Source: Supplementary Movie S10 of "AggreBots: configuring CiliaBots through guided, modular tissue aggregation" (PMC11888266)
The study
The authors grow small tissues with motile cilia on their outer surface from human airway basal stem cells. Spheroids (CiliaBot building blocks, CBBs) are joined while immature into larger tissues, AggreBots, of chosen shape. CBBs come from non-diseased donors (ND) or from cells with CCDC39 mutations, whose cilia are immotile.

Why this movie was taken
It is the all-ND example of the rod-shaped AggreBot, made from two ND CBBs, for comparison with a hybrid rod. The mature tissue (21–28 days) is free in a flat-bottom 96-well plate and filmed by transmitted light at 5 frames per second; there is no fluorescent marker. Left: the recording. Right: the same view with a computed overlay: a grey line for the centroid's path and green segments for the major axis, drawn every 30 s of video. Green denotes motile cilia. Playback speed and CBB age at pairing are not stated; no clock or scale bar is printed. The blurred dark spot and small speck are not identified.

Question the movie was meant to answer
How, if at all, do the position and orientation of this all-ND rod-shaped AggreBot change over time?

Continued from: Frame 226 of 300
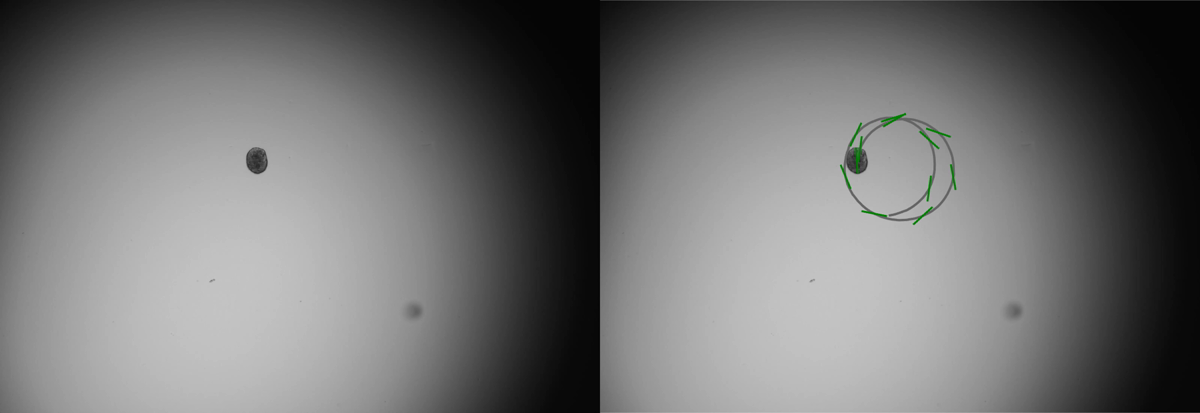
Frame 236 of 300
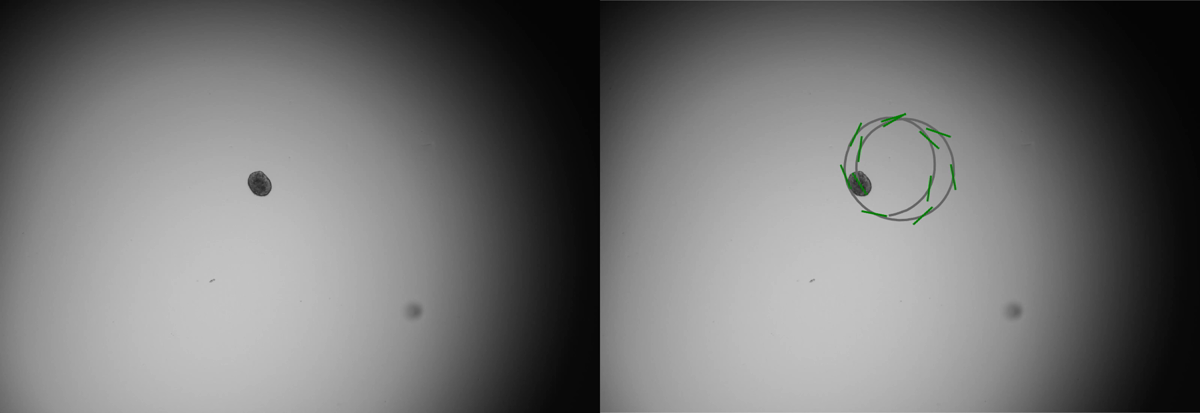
The surface cilia hold thrust and turning steady as the tissue rounds the inner flank of its displaced second lap. It swims nearly 0.9 body length at its usual pace while its long axis and heading each turn roughly 25–30 degrees counterclockwise, the outline pivoting intact.

The gap to the first track has stopped growing, at about 0.4 body length, as expected where the two headings run parallel. The tissue was about 0.7 body length outside on the opposite flank, so the loop has shifted by about 0.55 and its radius is probably a little larger.

The cause should soon show. Continued drift would carry the tissue beyond its last outer flank on the coming half-turn. A one-time dip in ciliary torque, perhaps from patches beating less in step, would leave this loop in place and bring the tissue back onto its second-lap track.

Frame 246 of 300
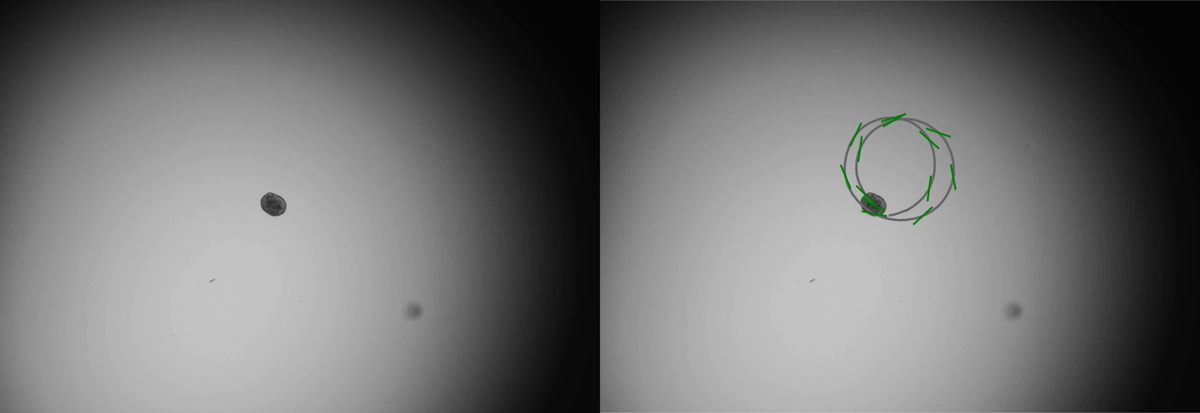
The tissue's cilia still bring thrust and torque round together as it leaves the inner flank. It swims about 0.9 body length at an even pace while its long axis turns roughly 25 degrees counterclockwise, still modestly ahead of the heading. The small bump on its trailing margin swings round by a similar amount, so the same ciliated surface is still acting in one plane.

The tissue's center remains inside the first track, but the gap has begun to shrink, to a little over a quarter of a body length, because its heading now points obliquely toward that track. It therefore lies inside where it closed its first lap, yet needs no new steering to meet the old paths: its present curvature should carry it close to the second-lap track near its start. That convergence is expected whether the loop drifts sideways or was shifted once, so it does not decide between slow flow and a temporary change in ciliary torque. The outer flank is still the test.

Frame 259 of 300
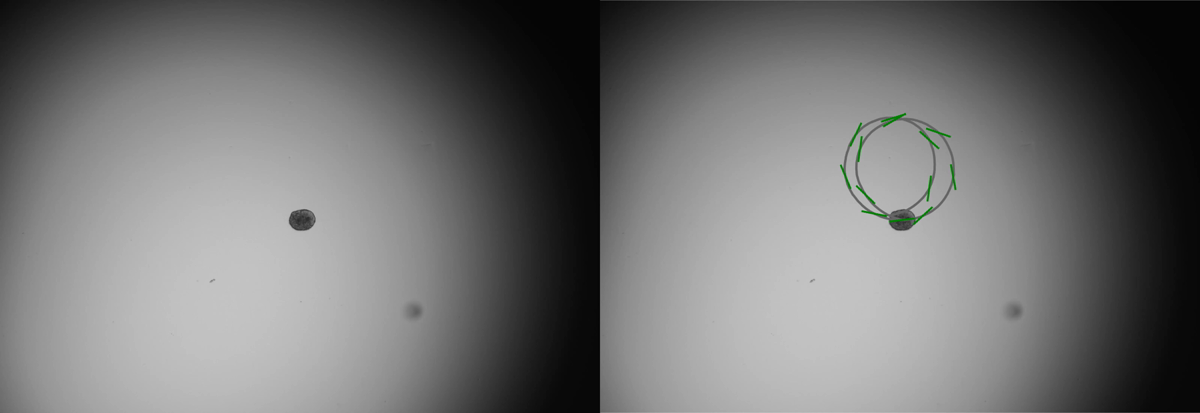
The tissue's cilia finish a second circuit about as quickly as the first. It swims about 1.2 body lengths at its usual pace, while its long axis turns roughly 35 degrees counterclockwise to lie almost across the well, still ahead of the heading. Both circuits took a little over three minutes, which argues that neither beat strength nor torque has declined lastingly. The early slowing was therefore not fatigue: the tissue slowed again, by about 10%, at the same headings on this lap and then recovered, as a weak push fixed in the well would cause.

The gap to the earlier paths has closed, as expected: the tissue's center passes outside its starting point and now meets the track of lap two near its beginning. Its heading is still slightly outward of that track, which would favor continued drift if it persists, but the angle is small and the body is still turning.

The raised corner on the trailing margin swings round with the outline, so the same ciliated surface still acts in one plane. Whether the loop is drifting or shifted once rests on the outer flank ahead.

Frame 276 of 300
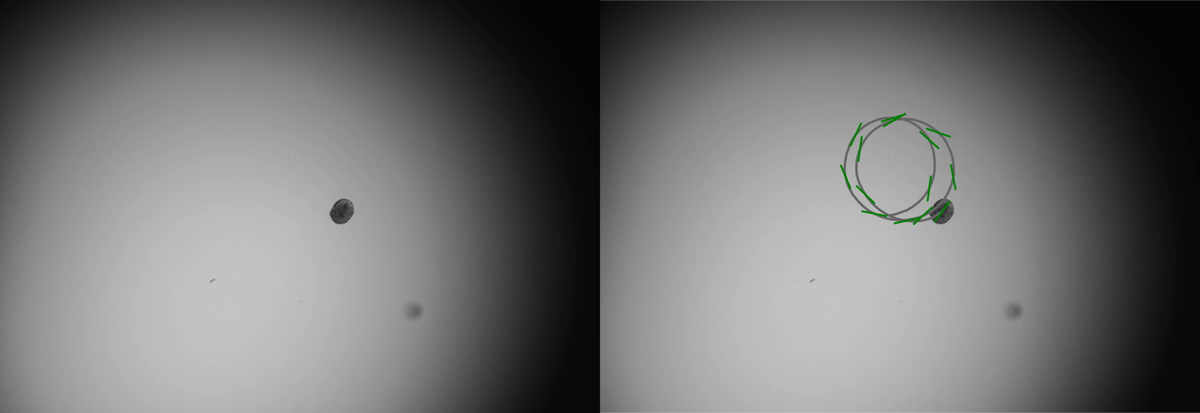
The surface cilia start a third lap with thrust and torque still coupled. The tissue swims about 1.5 body lengths at its usual pace while its long axis turns roughly 45–50 degrees counterclockwise, and the pointed corner on its trailing margin swings round with it, so the same ciliated surface works in one plane. The axis completes its second full rotation during this stretch, in about 3.3 minutes.

The outer-flank test is beginning to give an answer. The tissue's center runs outside the second-lap track by about a quarter of a body length; at the matching point one lap earlier the gap was about two-thirds. The tissue reaches this point turned about 10 degrees less far than a lap ago, so the gap is still opening. Compared at equal body orientation, it has moved about 0.4 body length over the last full rotation, against about 0.75 over the one before. The shift is therefore continuing in the same direction but more slowly, which favors an uneven drift over a single displacement. Patches of cilia repeatedly beating less in step, and so lowering torque, could still mimic it, and the outermost part of the lap is still ahead.

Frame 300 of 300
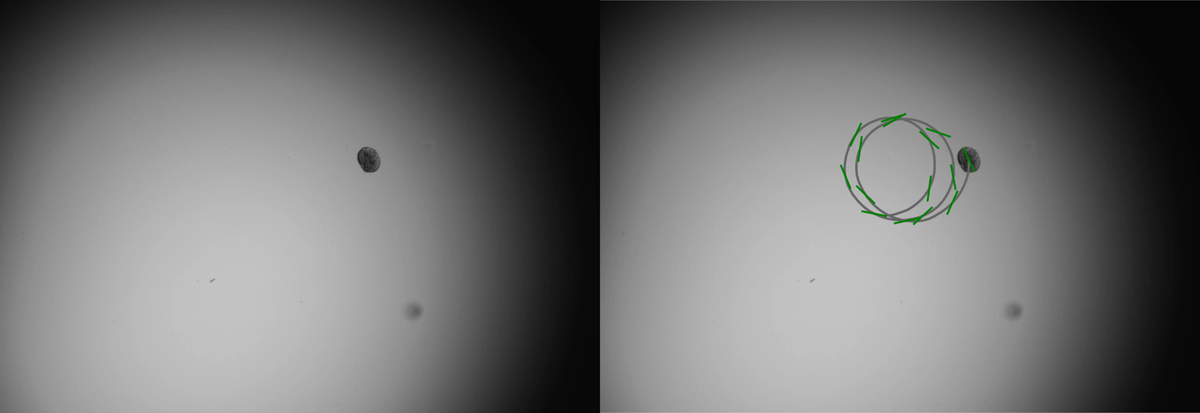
The surface cilia carry the tissue to the outer flank of its third lap at its usual pace: it swims about two body lengths while its long axis turns roughly 65 degrees counterclockwise, still ahead of the heading, and the outline pivots intact.

The outer-flank test now favors drift. The gap to the second-lap track has widened to a little over half a body length. Successive flanks have moved the same way by about 0.7, 0.4 and now 0.55, so slow, somewhat uneven drift at around 5% of swimming speed fits best. Drift also explains why half-turns alternate narrower and wider, without changing torque. A faint flow or slight floor tilt probably causes it, though repeated torque dips remain possible. The tiny particle nearby lies still while the loop keeps moving, so it gives no support to a flow here unless it has stuck to the floor.

Over more than two laps, then, this all-ND tissue circles at a radius near 1.8 body lengths, its orientation turning with its path. A stable asymmetry of its ciliated surface probably sets that turn, while its surroundings displace the loop.

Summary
In airway epithelium grown outward, multiciliated cells use dynein-driven axonemes to push fluid, and the reaction moves the free tissue. Inertia is negligible, so sustained motion implies sustained beating, although the cilia themselves are not resolved. The 30 s axis marks fall every 20 frames, so the sequence lasts about 7.5 min. From the first frames the tissue swam about one body length every 17 s while its long axis and path turned counterclockwise together. It passed a half-circle by about 2 min (frame 82) and returned close to its start by about 3 min (frame 124), with its axis about 30 degrees short of a full turn. It completed a second circuit in similar time, by about 6.5 min (frame 259), and was on the outer flank of a third at the end. The outline stayed compact, and the same mottled face stayed in view one turn later, so the tissue pivoted as a rigid body without obvious rolling. A stable asymmetry in cilia coverage, alignment or strength probably supplied the torque. Successive loops shifted toward the same side, probably through slow drift, and forward speed rose and fell by about 10–15% with heading in each lap.

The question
This movie answers the question clearly for this one tissue. Its position follows repeated counterclockwise loops, with a radius of roughly 1.7–1.9 body lengths and about 3.3 min per full turn, while the loop shifts by roughly 0.4–0.8 body length per turn. Its long axis rotates with the path, through about two and a quarter turns, staying about 10–25 degrees ahead of the heading. Frames 1–124 show the first loop, 137–259 the second, and 276–300 the third's outer flank; frames 137, 226 and 300 show the displacement best. In other movies of the study, a tissue of immotile-cilia cells does not move, which supports cilia as the motor, and a hybrid rod turns through nearly four turns in the same number of frames with shorter travel. The cause of the turn is answered only partly, because ciliary layout and beating are not visible. One tissue also cannot show whether all-ND rods generally circle.

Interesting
First, the radius and lap time persist for two laps, which could mean that the ciliary pattern is anchored by fixed basal bodies. Related airway-cell biobots that circle also tend to keep circling (PMC10811512). Another two-block rod in this study loops clockwise, so the direction seems particular to each tissue. I am confident in the persistence, moderately in its cause. High-speed imaging of beat direction, then acetylated tubulin and basal-foot staining of the same tissue, would test it; turning the tissue over should reverse a body-fixed turn.

Second, the loops drift at about 5% of swimming speed. A tiny nearby particle moved about 0.9 body length, mostly during the first lap, but roughly 50 degrees away from the loop's shift, and it stopped by about frame 200 while the loop kept moving. A speck that kept its place also swung by about 40 degrees. Weak flow is plausible, but these do not show that it moves the tissue. Tracer beads with and without the tissue, and a tilted or rotated plate, would separate flow, tilt and tissue-driven currents.

Third, the nominal rod is nearly round, about 1.2 times longer than wide, with an oblique heading. Fusion may have rounded it, making cilia matter more than shape; an end-on view is possible. Side-view imaging and donor-labeled building blocks would test this.

